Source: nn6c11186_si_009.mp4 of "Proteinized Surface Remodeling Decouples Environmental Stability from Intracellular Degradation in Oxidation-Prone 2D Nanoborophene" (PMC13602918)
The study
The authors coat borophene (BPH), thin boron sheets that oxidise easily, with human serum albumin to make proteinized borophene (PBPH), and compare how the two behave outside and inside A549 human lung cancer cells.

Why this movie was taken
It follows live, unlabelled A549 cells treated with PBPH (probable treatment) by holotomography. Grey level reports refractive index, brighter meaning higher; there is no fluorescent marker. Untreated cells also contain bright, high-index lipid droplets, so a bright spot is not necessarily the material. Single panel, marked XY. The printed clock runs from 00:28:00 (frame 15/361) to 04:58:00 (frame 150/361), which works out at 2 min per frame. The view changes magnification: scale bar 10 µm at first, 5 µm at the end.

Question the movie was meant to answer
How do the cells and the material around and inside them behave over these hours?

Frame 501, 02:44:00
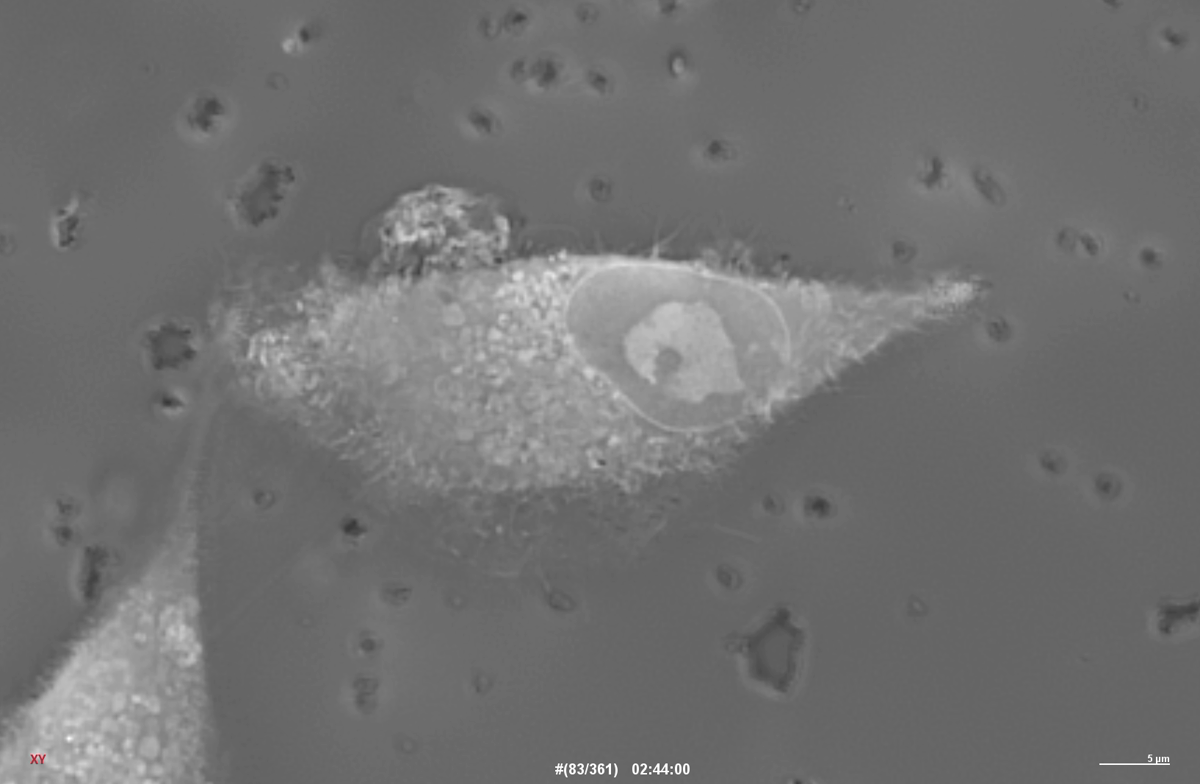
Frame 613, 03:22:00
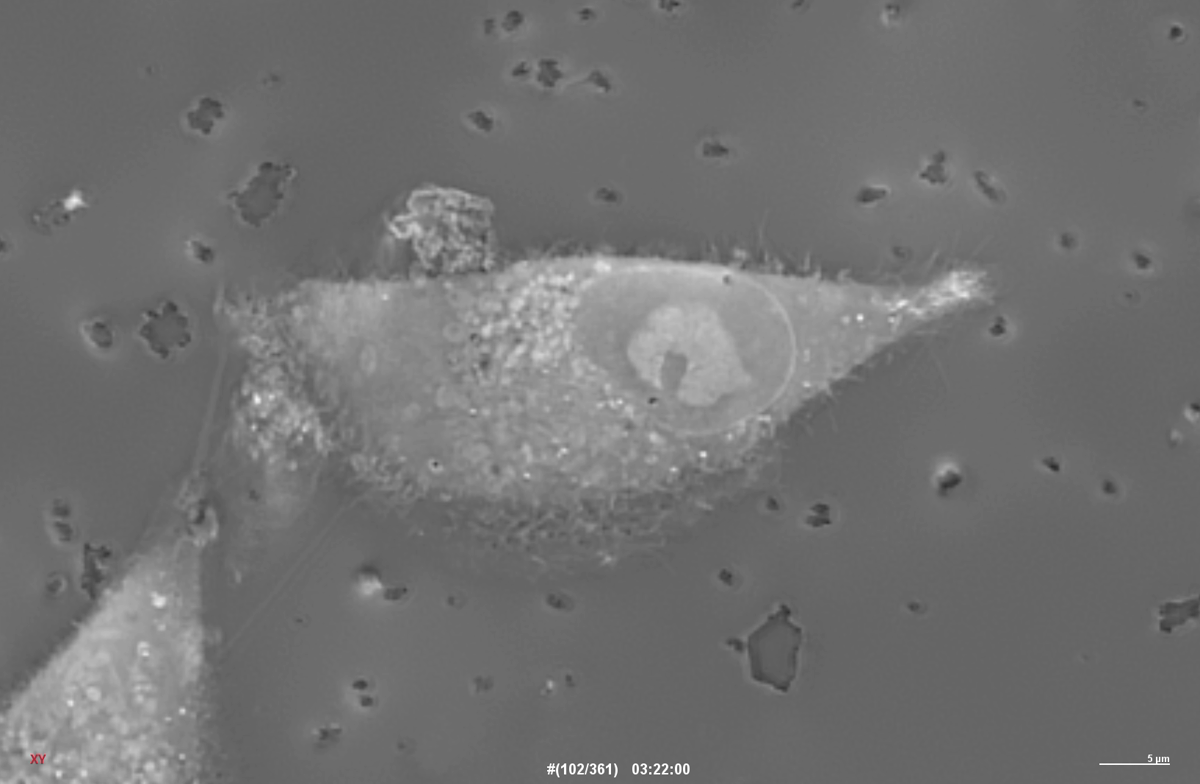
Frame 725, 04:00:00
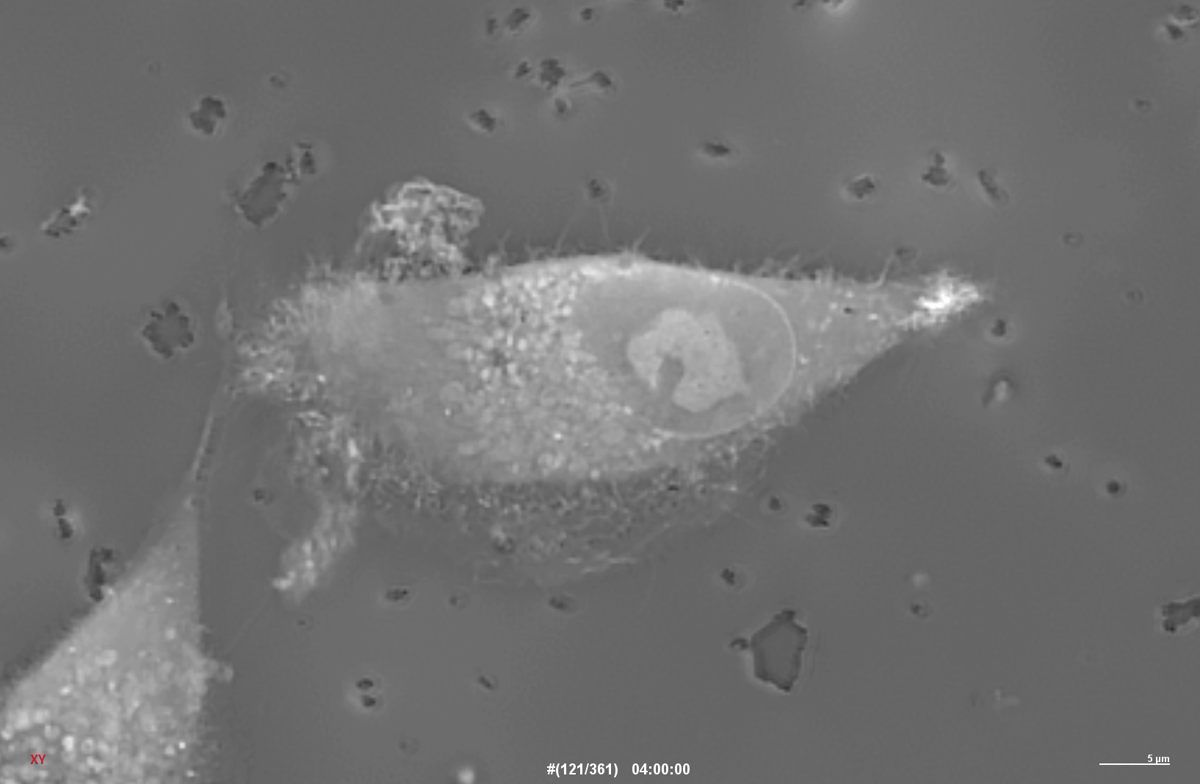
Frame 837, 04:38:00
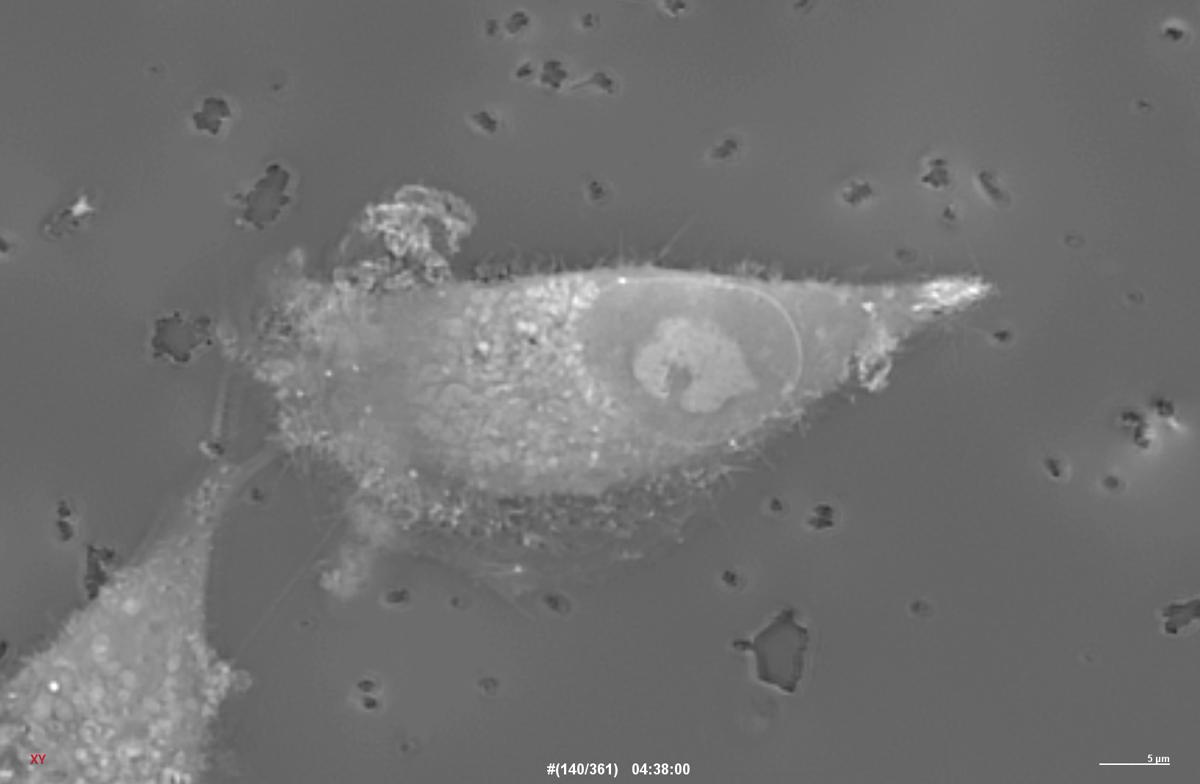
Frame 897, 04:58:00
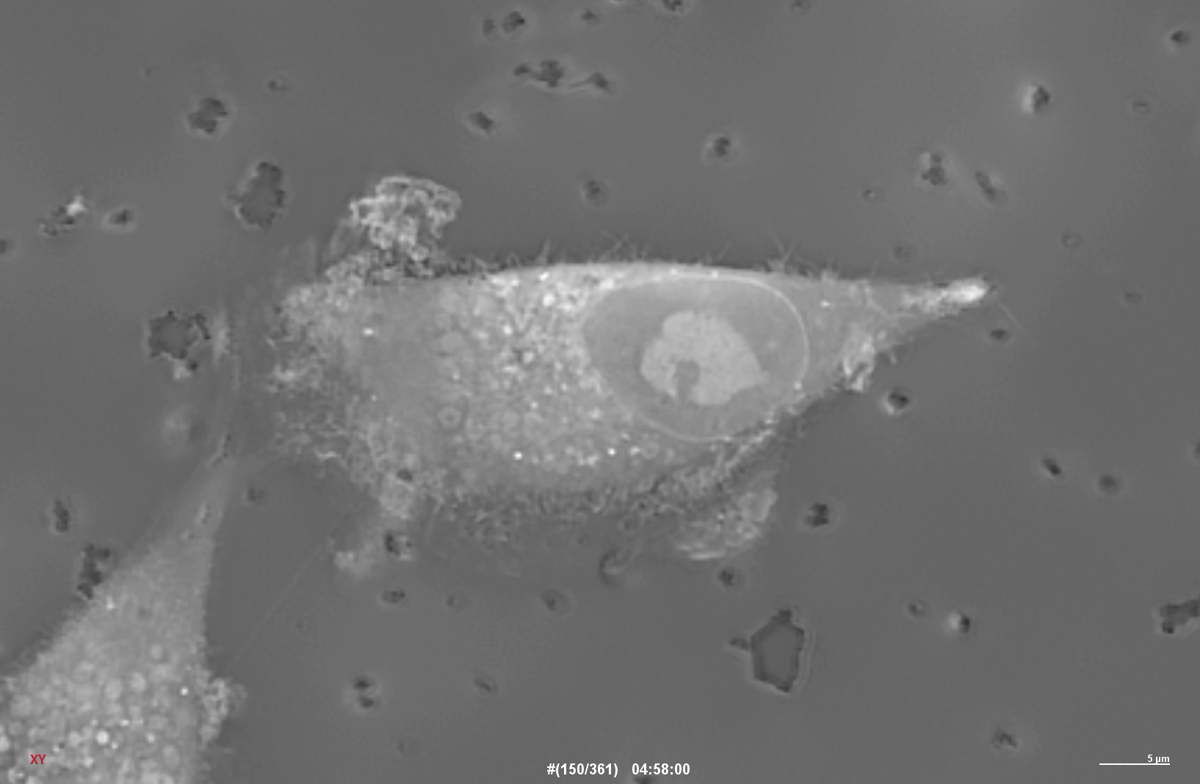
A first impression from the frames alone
A rounded bulge persists for about two hours at the foot of an intercellular thread. Seen: from about 02:56 the otherwise smooth margin of the lower cell carries a small round bulge, very roughly 2 µm wide. In several frames it looks like a pale ring beside a bright vesicle-rich patch (03:22, 03:48, 04:00, 04:22, 04:32). By 04:38-04:58 it has become a cluster of bumps. The straight thread running toward the upper cell ends at or next to it. The earlier notes do not mention it. Known: ordinary blebs retract within a minute or two. Inference: a bulge this stable, at a tension point, could be a stalled bleb where the cortex is pulled, a migrasome-like swelling on a retraction fibre, or a vesicle delivered or captured along the thread. Early local damage is possible, but the cell shows no other sign of it.

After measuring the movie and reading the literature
One long-lived round bulge on a cell's edge
In one living lung cancer cell a pale round bulge about 1.2 to 1.4 micrometres wide stays on the cell edge for about two hours, far longer than an ordinary bleb, but a nearby thread lines up with it only for part of that time and so does not appear to be what holds it there.

This rests on one bulge in one cell, with no membrane label, z-stack or untreated control, so what it is made of and why it forms are untested.

The bulge itself is real. Close-ups at the two-minute time points show a lumpy bright patch near the right margin of the lower cell, and a smooth round body rising from the patch's upper edge at about 02:42-02:50. It remains for about two hours, to the end of the movie, where it becomes less clear. Template tracking follows it in 68 of 68 sampled frames, 66 with a correlation of at least 0.80. It drifts about 6.5 µm while well-matched substrate particles shift only a few pixels. Averaged images give a width of about 1.2-1.4 µm after early growth, smaller than the 2 µm first estimated. Its brightness lies between medium and cytoplasm, as a small compartment poor in organelles would look.

The proposed link with the intercellular thread is not supported. If the thread held or fed the bulge, the two should stay together. The bulge lies within one bulge radius of the thread line in only 19 of 63 usable fits. It begins about 2 µm to one side, overlaps roughly from 03:50 to 04:32 and ends about 1.5 µm to the other side. The images are best-focus projections, so even the overlap may not be contact.

The bulge arose beside the lumpy patch, and by eye a patch stays next to it. A direct test of whether they move together was inconclusive: correlation 0.21 or 0.40 depending on the measure, and close together in half the frames against about a third by chance. I therefore do not claim the patch carries or causes it.

One of five other movies, 011, has fainter pale spheres beside a lumpy patch, with no visible thread, between 09:32 and 10:12. These were followed by eye only, and an automatic scan missed them, so absence elsewhere is not shown.

The best reading is a bleb that failed to retract, or a vesicle still attached to the cell. Small round blebs usually last a minute or two (PMC5454083; PMC13364714), although elongated leader blebs in confined melanoma cells exceed 25 minutes. What is left as new is the roughly two-hour life of one small round bulge on a spread cell. The source passages read do not mention it, nor do Figures S8 and S9; the main figures could not be opened. It is a modest new case of a known kind.

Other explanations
1) Bulge held or pulled by the thread (first reader): about 7%. For: within one radius in 19 of 63 fits, mostly 03:50-04:32. Against: 44 of 63 fits outside, starting about 2 µm away on one side and ending about 1.5 µm on the other. The projection and some bad fits leave a little room.
2) Migrasome-like swelling, or a vesicle delivered along the thread: about 5%. For: size. Against: appears on the cell margin and off the line; no object was noticed travelling along the thread.
3) Short blebs re-forming at one site: about 8%. Against: same rounded form at successive 2-min points.
4) Captured extracellular particle or material: about 10%. For: lumpy patch nearby, dark particle beside the 011 spheres. Against: free particles mostly look dark and irregular.
5) Early local injury: about 5%. Against: single bulge; however the nucleus of this cell is out of frame and there is no death marker.
6) Optical or focus artefact: <2%.

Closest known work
PMC13364714 (opened by keyword): in confined melanoma cells, small round peripheral blebs live <1 min, while elongated leader blebs live >25 min. Same: a long-lived bleb in a cancer cell. Differs: theirs are large, elongated and need confinement; here one small round bulge persists about 2 h on a spread, unconfined A549 cell.
PMC5454083 (opened by keyword): blebs spherical, expand up to 2 µm, cycle roughly 1-2 min. Same shape and size; differs in duration.
PMC9950420 (opened by keyword): swellings on membrane tubes lasting 29-73 s without TSPAN4, longer with it. Same size range; differs because ours is on the cell margin.
PMC4632591 (opened, no keyword match; abstract only): model of bleb retraction by cortex rebuilding.
PMC13613449 (not opened, abstract): blebs derived from A549 cells, isolated.
Left as new: one small round bulge with about 2 h persistence; nothing about cause.

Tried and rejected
Co-movement of bulge and patch: tested, not established, so the earlier claim that they travel together is withdrawn. Rim-fit diameter: unstable (0.9-1.8 µm), replaced by averages. Bulge versus thread contrast across focus changes: r about 0.1-0.2, uninformative about height. Persistence scan of all movies: no output; reduced scan insensitive. Lumpy mass in 010: long-lived but no clear pale sphere. Literature searches: checks.

